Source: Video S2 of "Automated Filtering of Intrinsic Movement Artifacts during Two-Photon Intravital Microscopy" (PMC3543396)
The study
The authors image nervous tissue in living, isoflurane-anaesthetised mice by two-photon microscopy and develop an ImageJ macro, Intravital_Microscopy_Toolbox, for processing the resulting time-lapse videos.

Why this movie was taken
It gives example recordings from two preparations with an implanted window. Left panel: brain parenchyma (cortex), scale bar 15 µm. Right panel: spinal cord through a window, scale bar 30 µm. The label gives the mouse as Thy1-eCFP x CX3CR1-eGFP with Texas Red-dextran. Blue/cyan is CFP (Thy1, axons and neurites), green is GFP (CX3CR1, microglia), and red is the dextran marking blood vessels. GFP cells look whitish in the left panel; another video of the paper shows microglia in white, but this is not stated here. Each panel has its own clock, read as min:s, and the two do not match: the left reads 0:00 in the first frame and 28:58.9 in the last; the right reads 16:21.2 and 16:16.2, so it may be looped. The frame interval is not stated.

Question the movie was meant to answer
How steady is the image over time in each windowed preparation, and if it moves, in what way and by how much?

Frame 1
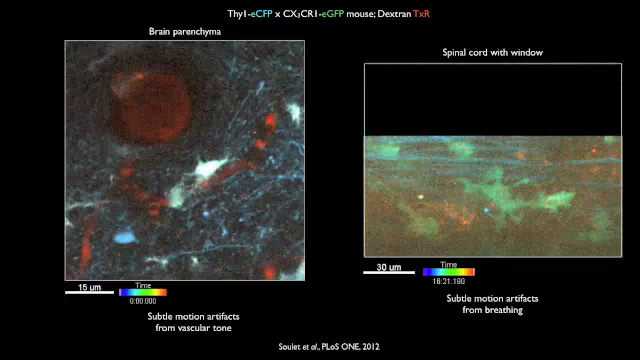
In this living mouse, circulation and breathing can displace nervous tissue even when its cells stay put. In cortex, Texas Red-dextran fills the plasma of a vessel roughly 20 µm across and of nearby capillaries. The capillary signal is broken into segments, as expected where blood cells exclude dextran. Thy1-CFP marks fine neurites threading the parenchyma, and two CX3CR1-GFP cells lie against a capillary. These are probably microglia, although perivascular macrophages also express CX3CR1.

In the spinal cord, CFP axons run in parallel, as in a white-matter tract. Below them a GFP cell, or two touching cells, extends a few thick processes. It could be a reactive microglial cell or a macrophage near the surface. Dextran here appears as haze and puncta rather than a clear lumen, so leakage, uptake by cells or out-of-focus vessels are all possible.

If the large cortical vessel is an arteriole, its smooth muscle could change its diameter and push on surrounding tissue; isoflurane generally dilates such vessels. Breathing instead moves the spine rhythmically, carrying the cord with it. The test is whether axons, vessels and cells shift together, or only tissue beside a vessel deforms. Both tissues are clearly resolved now, but one frame cannot establish movement, vessel tone or flow.

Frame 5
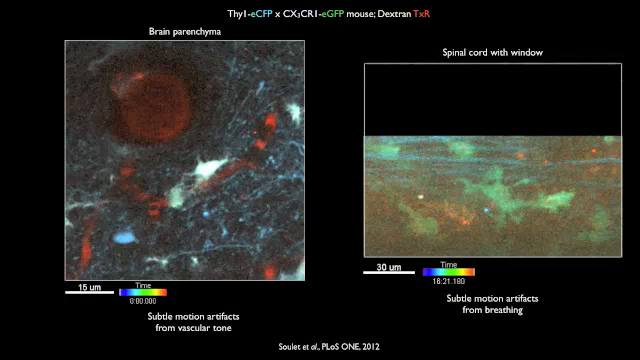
Neither tissue has been sampled again yet: both clocks are unchanged, so this is the same instant held on screen and it says nothing about how steady the cortex or cord is. The Texas Red-dextran segments in the cortical capillary show why this matters. In other work, red cells in cortical capillaries usually travel at a fraction of a millimetre to a few millimetres per second, so in a perfused capillary a fresh scan would be expected to catch the dark gaps in new places. Here every gap sits where it was, but with the clock stopped that cannot be read as stalled flow.

For the same reason, the unchanged width of the large vessel does not show stable tone, and the fixed outlines of the CX3CR1-GFP cells do not show that they are quiescent. The slight differences in grain are compression.

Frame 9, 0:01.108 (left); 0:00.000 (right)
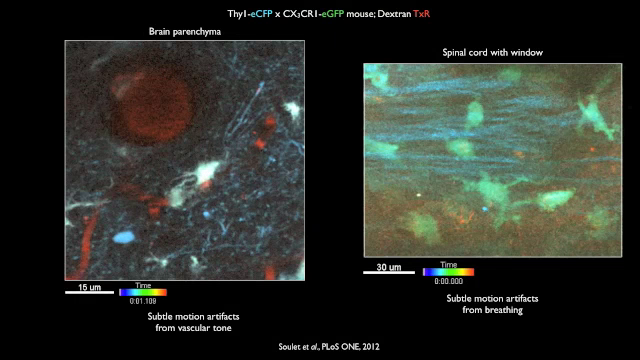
The cortex is resampled after 1.1 s, and blood flow or a small change in depth has altered the capillary. Texas Red-dextran now leaves only a few patches beside the CX3CR1-GFP cells, as passing red cells could cause. But a pair of Thy1-CFP neurites has also become sharper nearby, which flow cannot explain, so the tissue has probably shifted slightly in depth. Sideways, the CFP and GFP bodies hold within about 1 µm. The large vessel keeps its width, so no tone change shows.

The cord's clock has wrapped to zero, so the earlier view was some 16 min later, and its blank strip was missing image, not displacement. Small landmarks agree within about 1-2 µm. Forward in time, the branched GFP cell goes from compact to more spread and a neighbour gains a process, suggesting microglial or macrophage remodelling, though depth could contribute. The dextran cluster persists, fitting uptake or trapped leakage. Breathing cannot be judged from this pair.

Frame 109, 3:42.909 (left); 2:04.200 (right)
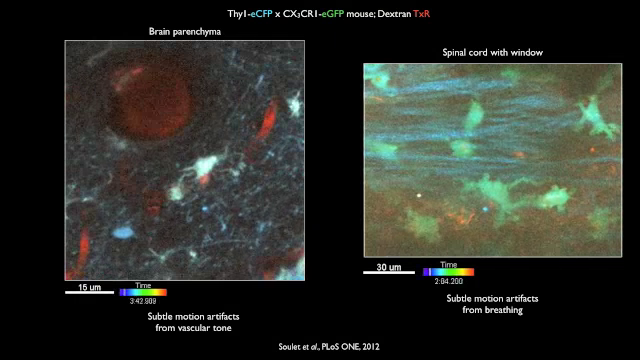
The cortex is moving mainly in depth, and back again, often between scans only a few seconds apart. The dextran-filled capillary beside the lower CX3CR1-GFP cell is clear at 1:13, nearly gone at 1:53, back by 3:07 and gone at 3:42. Meanwhile the Thy1-CFP body changes up to twofold in brightness from scan to scan and fine neurites come and go. Passing red cells could empty the capillary but not dim a body outside it, so depth probably explains much of the earlier capillary change. The two do not rise and fall in step, so red cells may contribute too. Sideways, the capillary, neurites, GFP cells and large vessel have shifted together by about 1.5 µm, and the large vessel's width changes little. Vascular tone may still drive this from another vessel or depth, but no diameter change shown here proves it.

The cord's puncta hold within about 0.5 µm over two minutes, so any breathing motion is small at the sampled moments. Against them, the spindle-shaped GFP cell beside the central one progressively grows short projections, while the central cell keeps its short upper bumps and thin arms. This is probably genuine microglial or macrophage remodelling, at a speed typical of microglial processes.

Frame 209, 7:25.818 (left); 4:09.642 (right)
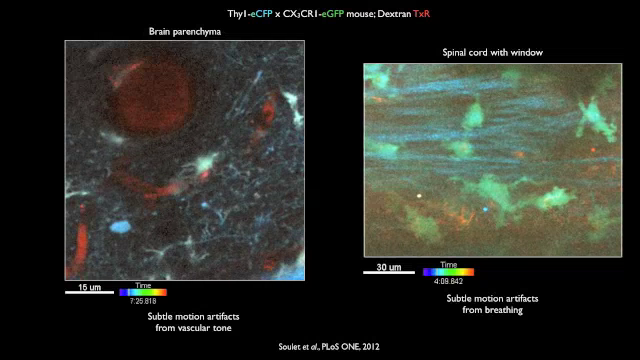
The cortex keeps wobbling through the focal plane on top of a sideways drift that carries the whole field together. The dextran-filled capillary junction and the Thy1-CFP body are both clear at 4:19 and 7:25, the lower CX3CR1-GFP cell fades gradually, and paired neurites vanish and return, as changes of depth would produce. Since 3:42 the large vessel, the CFP body, the central GFP cells and neurites across the field have all moved the same way by about 1.3-1.9 µm. Tissue beside the large vessel is therefore not visibly squeezed or stretched more than the rest, and the vessel shows no clear diameter change, so vascular tone remains unproven.

Stripes in one capillary branch probably mark red cells passing during the scan. The capillary near the outer GFP cell alternates between a dark core ringed by dextran, as at 4:45, and solid filling, as around 5:10-5:30; the core is back by 6:30 and again at 7:25. Blood cells passing or pausing could do this, but so could a bent capillary cut at changing depths.

In the cord, puncta stay within about 0.5 µm. Against them, the central GFP cell draws in its short upper projections by about 3:00 and shows a faint new fringe there by 4:09. Its thin lateral process persists while its neighbour becomes more ragged, supporting continued remodelling.

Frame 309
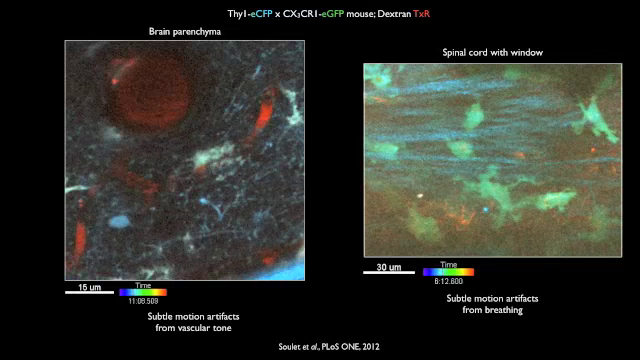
The cortex swings repeatedly between neighbouring depths on top of a slower drift. One set of fine GFP processes gives way to another near the lower edge and then returns, while the dextran-filled capillary lengthens and shortens. The bright curved structure at that edge meanwhile widens far more than the 1-2 µm sideways shift shared by the large vessel and CFP body, as expected if an oblique surface is coming into the optical section. The vessel's width barely changes, so vascular tone is still unproven. The outer capillary's dark core shows at the same place in most scans from about 8:00 to 10:45, but drops out of several in between and from most after that. A recurring position favours a lodged cell or a bulging endothelial nucleus over passing red cells, with depth swings hiding it at times. The central GFP cell now looks broader and more branched, but depth could explain this.

In the cord, puncta again hold within about 0.5 µm. Against them, the central GFP cell raises a branch toward the axons by 5:10 and keeps it, roughly 5 µm in two minutes, while its ragged neighbour smooths into a spindle. This is probably active remodelling, with microglia or macrophages extending some processes and withdrawing others.

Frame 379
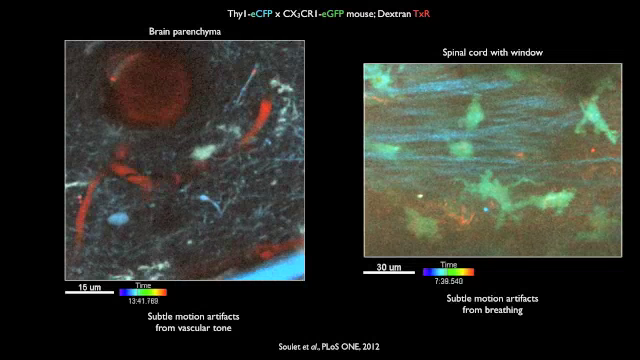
The cortex keeps wobbling in depth, which now explains why the central CX3CR1-GFP cell looked broader and more branched. It narrows to a compact soma by 13:15 while its neighbourhood changes too: the forked CFP neurite shrinks to a dot at 12:29 and returns. At 13:41 a long dextran-filled capillary joins the junction and a thin neurite sharpens near the outer capillary. Both were fragments or faint in the scan a few seconds earlier, so this is an abrupt swing of the section rather than a vessel newly filling. Sideways, the CFP body and the large vessel shift together by about 1 µm, and the vessel's width barely changes, so vascular tone remains unproven. Dark stripes crossing the capillary junction change position between scans, consistent with red cells still passing. The outer capillary's dark core shows at 12:29, but its lower stretch is solidly filled at 13:15 and 13:41, so whether the core is fixed remains open.

In the cord, puncta again hold within about 0.5 µm. Against them, the central GFP cell's branch toward the axons shortens by roughly 3 µm, so that extension was temporary, while the ovoid cell among the axons draws out a pointed tip. This fits continuing, local process turnover.

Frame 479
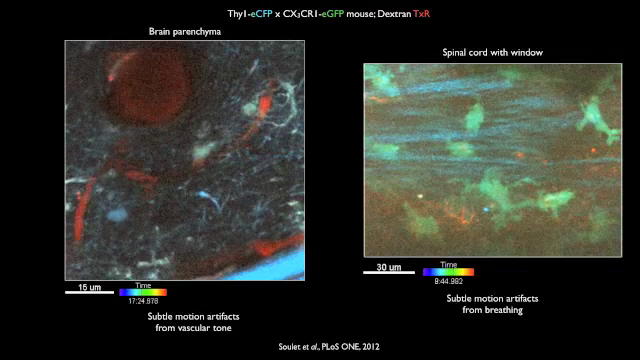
The cortex is drifting slowly through the focal plane, gradually exposing a CX3CR1-GFP cell beside the outer dextran-filled capillary. By 17:24 it shows a rounded body and, across the capillary, fine branching processes, probably one ramified microglial cell wrapping the vessel. A cell moving into place is less likely because other structures change too: the capillary junction fades by 15:22 and partly returns, the forked CFP neurite thins and recovers, and a dextran-filled stub beneath the central GFP cell brightens, then dims. These changes fit faster depth reversals superimposed on the drift. Sideways, the CFP body shifts only about 1 µm, and the large vessel's width barely changes, so vascular tone is still unproven as the cause.

In the cord, puncta again hold within about 0.5 µm. Against them, the central GFP cell withdraws the rest of its branch toward the axons by about 9:00, then raises a new one from the other side of its upper edge by 9:44, while its thin lateral process stays traceable. Its spindle-shaped neighbour roughens, and the cell at the tract's far edge ends in a forked tip, consistent with continuing process turnover. No breathing displacement is evident between scans.

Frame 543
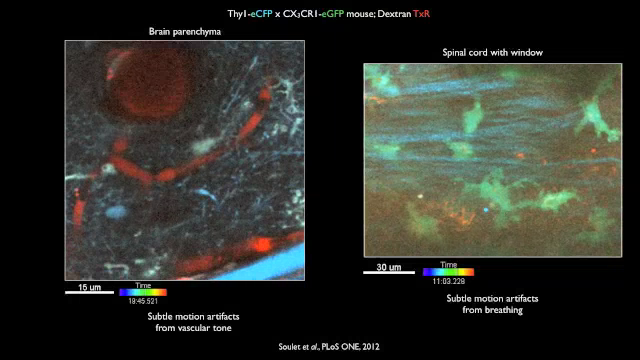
The cortex now makes its largest swing in depth for several minutes, mostly after 18:57. The dextran-filled junction sharpens to a Y, then a continuous capillary appears from it past the central CX3CR1-GFP cell to the outer capillary by 19:45. These separate-looking segments are therefore probably one vessel weaving through the focal plane. Reperfusion alone cannot explain this, because the CFP body brightens, the forked CFP neurite changes shape, the upper GFP soma fades and a GFP body emerges beside the junction. The large vessel, CFP body and central GFP cell also shift together by about 1 µm. The large vessel's width barely changes, so vascular tone remains unproven. In the outer capillary a dark gap, a few micrometres long, spans the lumen between two bright dextran columns and holds its place from 19:24 to 19:45. Red cells passing freely would not stay put over several scans, so a paused blood cell is likely, though a local dip out of the section remains possible.

In the cord, puncta stay within about 0.5 µm. The central GFP cell's newest projection toward the axons lengthens, and its thin lateral process puts out a small side branch, so process turnover probably continues.

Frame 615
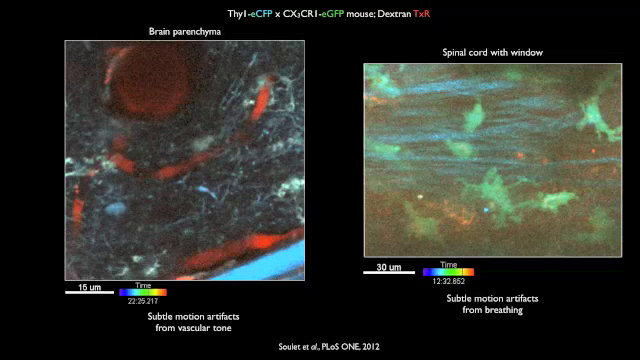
The cortex stays near the depth that exposed the long capillary for about two minutes, then eases back in small reversals. The stretch past the central CX3CR1-GFP cell dims by 20:12, while the Thy1-CFP neurite lengthens, shortens and lengthens again. By 22:25 a gap opens at the capillary junction, the GFP body beside it gives way to finer processes, and GFP structures at the opposite edge brighten. So many linked changes favour depth, though red cells could add to the junction gap. The CFP body moves only about 1 µm, and the large vessel's width still barely changes.

The outer capillary's dark gap holds until about 20:16, shifts a few micrometres inward toward the central GFP cell by 20:30, and leaves that stretch solidly filled by 20:34, while neighbouring GFP processes change little. A blood cell that paused for about a minute and moved on explains this best, although local tilt remains possible. Brief stalls are normal in mouse cortex, but most last under 8 s (PMC10495839), so this would be a long one.

In the cord, puncta hold within about 0.5 µm while the central GFP cell broadens its projection toward the axons into a looped pair of branches, probably continuing process turnover.

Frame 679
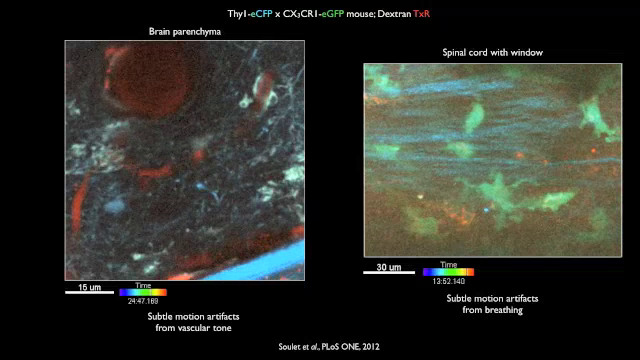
The cortex settles somewhat in depth late in this interval, and blood flow becomes a more likely contributor to the capillary changes. The long dextran-filled capillary briefly reconnects from the junction to the outer vessel at 23:37, then breaks up by 23:58, yet the forked Thy1-CFP neurite keeps nearly the same shape to 24:47. Red cells excluding dextran could explain that better than a large depth swing. Depth has not stopped changing, since GFP processes brighten beside the junction and at the opposite edge, and a loop emerges along the outer capillary. The dextran-filled vessel beside the thick CFP structure loses much of its signal by 24:47, so changed filling or a shifted section are both possible. The CFP body shifts by about 1 µm, part of a drift that the large vessel shares, and the vessel's width barely changes; vascular tone remains unproven.

In the cord, puncta hold within about 1 µm. Against them, the central GFP cell's broad projection narrows and slender side arms become clearer, while the ovoid cell smooths its outline, probably continued process turnover.

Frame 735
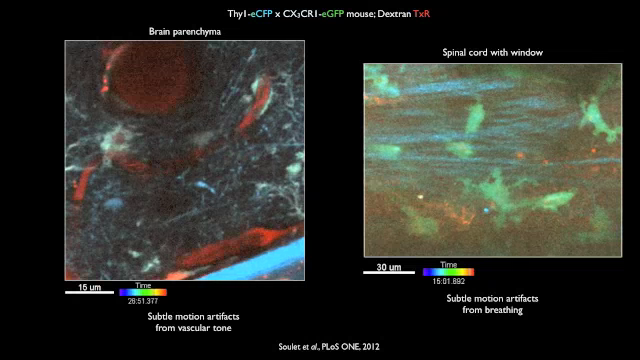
The cortex swings in depth again, mostly after 25:50, while the vessel beside the thick CFP structure refills with Texas Red-dextran. By 26:30 the long capillary reconnects from the junction to the outer vessel, the CFP neurite loses its forked tail, and a GFP cell beside the junction resolves into a body ringed by radiating processes. Its centre holds faint dextran, so this probable microglial cell may encircle a capillary branch.

Depth alone fits the refilling vessel less well: a very bright bulb at 26:30 gives way within about 20 s to more even filling along its length. Plasma and red cells probably redistributed there, with the swing contributing. The CFP body moves only about 1 µm and the large vessel's width barely changes, so vascular tone remains unproven.

In the cord, puncta hold within about 0.5 µm. Against them, the central GFP cell's slender arm toward its spindle-shaped neighbour fades while the opposite side becomes more branched, consistent with continuing process turnover.

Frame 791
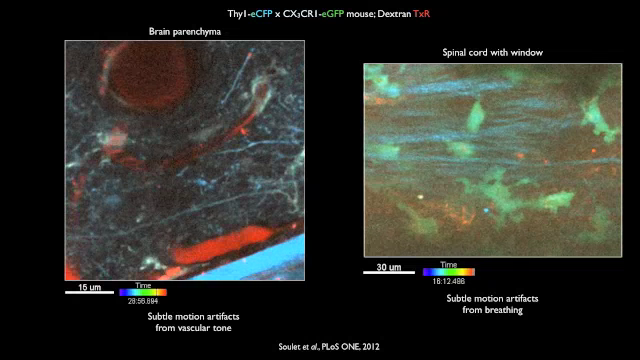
The cortex swings through the focal plane in both directions, ending in a new optical section. At 27:13 the long capillary breaks up, a dextran spot appears beneath the central CX3CR1-GFP cell and the forked Thy1-CFP neurite changes shape, but all largely recover by 27:31. Through 28:33 depth varies less, until by 28:56 long CFP neurites cross the field. The GFP body beside the junction gives way to a striped dextran patch, supporting a probable microglial cell against a capillary branch, with red cells probably passing during the scan.

The vessel beside the thick CFP structure fills evenly in this same swing, so my previous note probably underweighted depth, though plasma redistribution can still contribute. The large vessel's width barely changes; the authors' caption blames vascular tone, but these frames do not demonstrate it.

In the cord, puncta hold within about 0.5 µm. Against them, the spindle-shaped GFP cell shortens and roughens while the central cell's upper branches rearrange, probably process turnover. Successive scans still match closely, so breathing is leaving little displacement here.

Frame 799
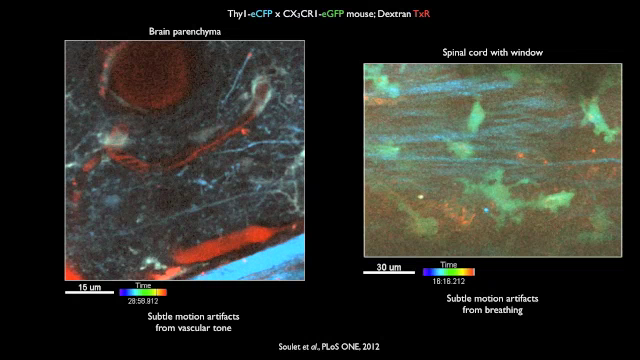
The cortex is still shifting in depth within about 2 s, faster than microglia normally remodel. The dextran-filled capillary sharpens toward the junction and the outer segment brightens, while a long, thin neurite fades along its far end. Nearby Thy1-CFP neurites and the vessel beside the thick CFP structure keep their places and widths, so this is a small change in depth or tilt with little sideways motion. The GFP body at the junction becomes distinct again, so its replacement by dextran in my last note was a change of section, not movement of the cell. Oblique stripes in the capillary rearrange between scans, consistent with red cells still flowing. The large vessel shows no clear diameter change, leaving vascular tone unproven.

In the cord, puncta hold within about 0.5 µm over 3.7 s and GFP outlines are essentially unchanged, as expected if their earlier changes were minute-scale remodelling. Scans come about 1.2 s apart, close to one breath under isoflurane, and do not keep step with it unless the two rates happen to match. A large breathing displacement should therefore have shown up in some of them, and none does.

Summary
Living tissue shifts with circulation and breathing while its cells also move on their own, and the two preparations separate these differently. The cortex drifted through the focal plane for 29 min, with faster reversals, some lasting a single scan. The CX3CR1-GFP cells bright at 0:00 had faded by 17:24, when a branched cell appeared beside the outer capillary. Dextran-filled capillary segments joined into one continuous vessel at 19:45 and 26:30, broke apart, and were in view again at 28:58. Depth explains most of this because CFP, GFP and dextran structures changed together. Stripes that rearranged between scans suggest that red cells kept flowing. In the outer capillary, a dark gap held from about 19:24 to 20:16, then slid away, probably a blood cell that paused.

The spinal cord stayed nearly fixed for 16 min while its GFP cells changed shape. One grew short projections by 2:04, smoothed into a spindle by about 6:00 and later roughened again. The central cell repeatedly raised and withdrew branches toward the axons, tall near 5:00-7:00, low near 9:00, then regrown elsewhere on its edge. This is probably microglial or macrophage process turnover over minutes, far slower than a breath.

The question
The movie answers it largely. Cortex is unsteady in two ways. All structures, including the large vessel, drift sideways together by about 10 µm in 29 min, a steady 0.3-0.4 µm/min. Depth also wobbles, most between successive scans in the first ten minutes, roughly halving in strength later; its size cannot be measured from one plane. The cord creeps only about 1-1.5 µm in 16 min. Successive scans, and strips within them, agree within about 0.3 µm at most and usually below 0.1 µm; the blank strip at 16:21 is missing image. By contrast, the cord in the paper's Video S1 repeatedly drops out of focus, with breathing given as the cause. The caption blames vascular tone for the cortex, but the large vessel's measured width scatters by only about 0.5 µm between scans and does not follow the brightness swings of the CFP body. Its outline broadens slowly along one axis, where nearby wall signal merges with the lumen, so tone in that vessel is not demonstrated; another vessel could act.

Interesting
GFP cells in cortex hug capillaries: branches span one at 17:24, and a GFP loop follows it at 24:47 and 28:58. The authors call the GFP cells of this same recording microglia in Video S8, and microglia sitting on capillaries beside pericytes are known from cortex and spinal cord (PMC10952742). Perivascular macrophages also express CX3CR1, so contact is fairly likely but identity is not certain. Z-stacks with P2RY12 and CD206 staining would separate them.

The thick structure beside the lower cortical vessel, called CFP in my notes, is roughly 10 µm wide and faintly streaked at 28:58, which is large for a neurite. It might be collagen giving second-harmonic signal near a vessel or the meninges, suggesting drift toward the surface. This is speculative. Changing the excitation wavelength would test it, since harmonic signal follows half that wavelength; so would imaging a CFP-negative mouse.

The cord's dextran tangle persists below the axons near remodelling GFP cells. It could be dextran taken up by phagocytes or leaked and trapped, perhaps after surgery. I am confident it persists, but not why. Imaging before and after dextran injection, then staining for CD68 and vessel walls, would distinguish these.

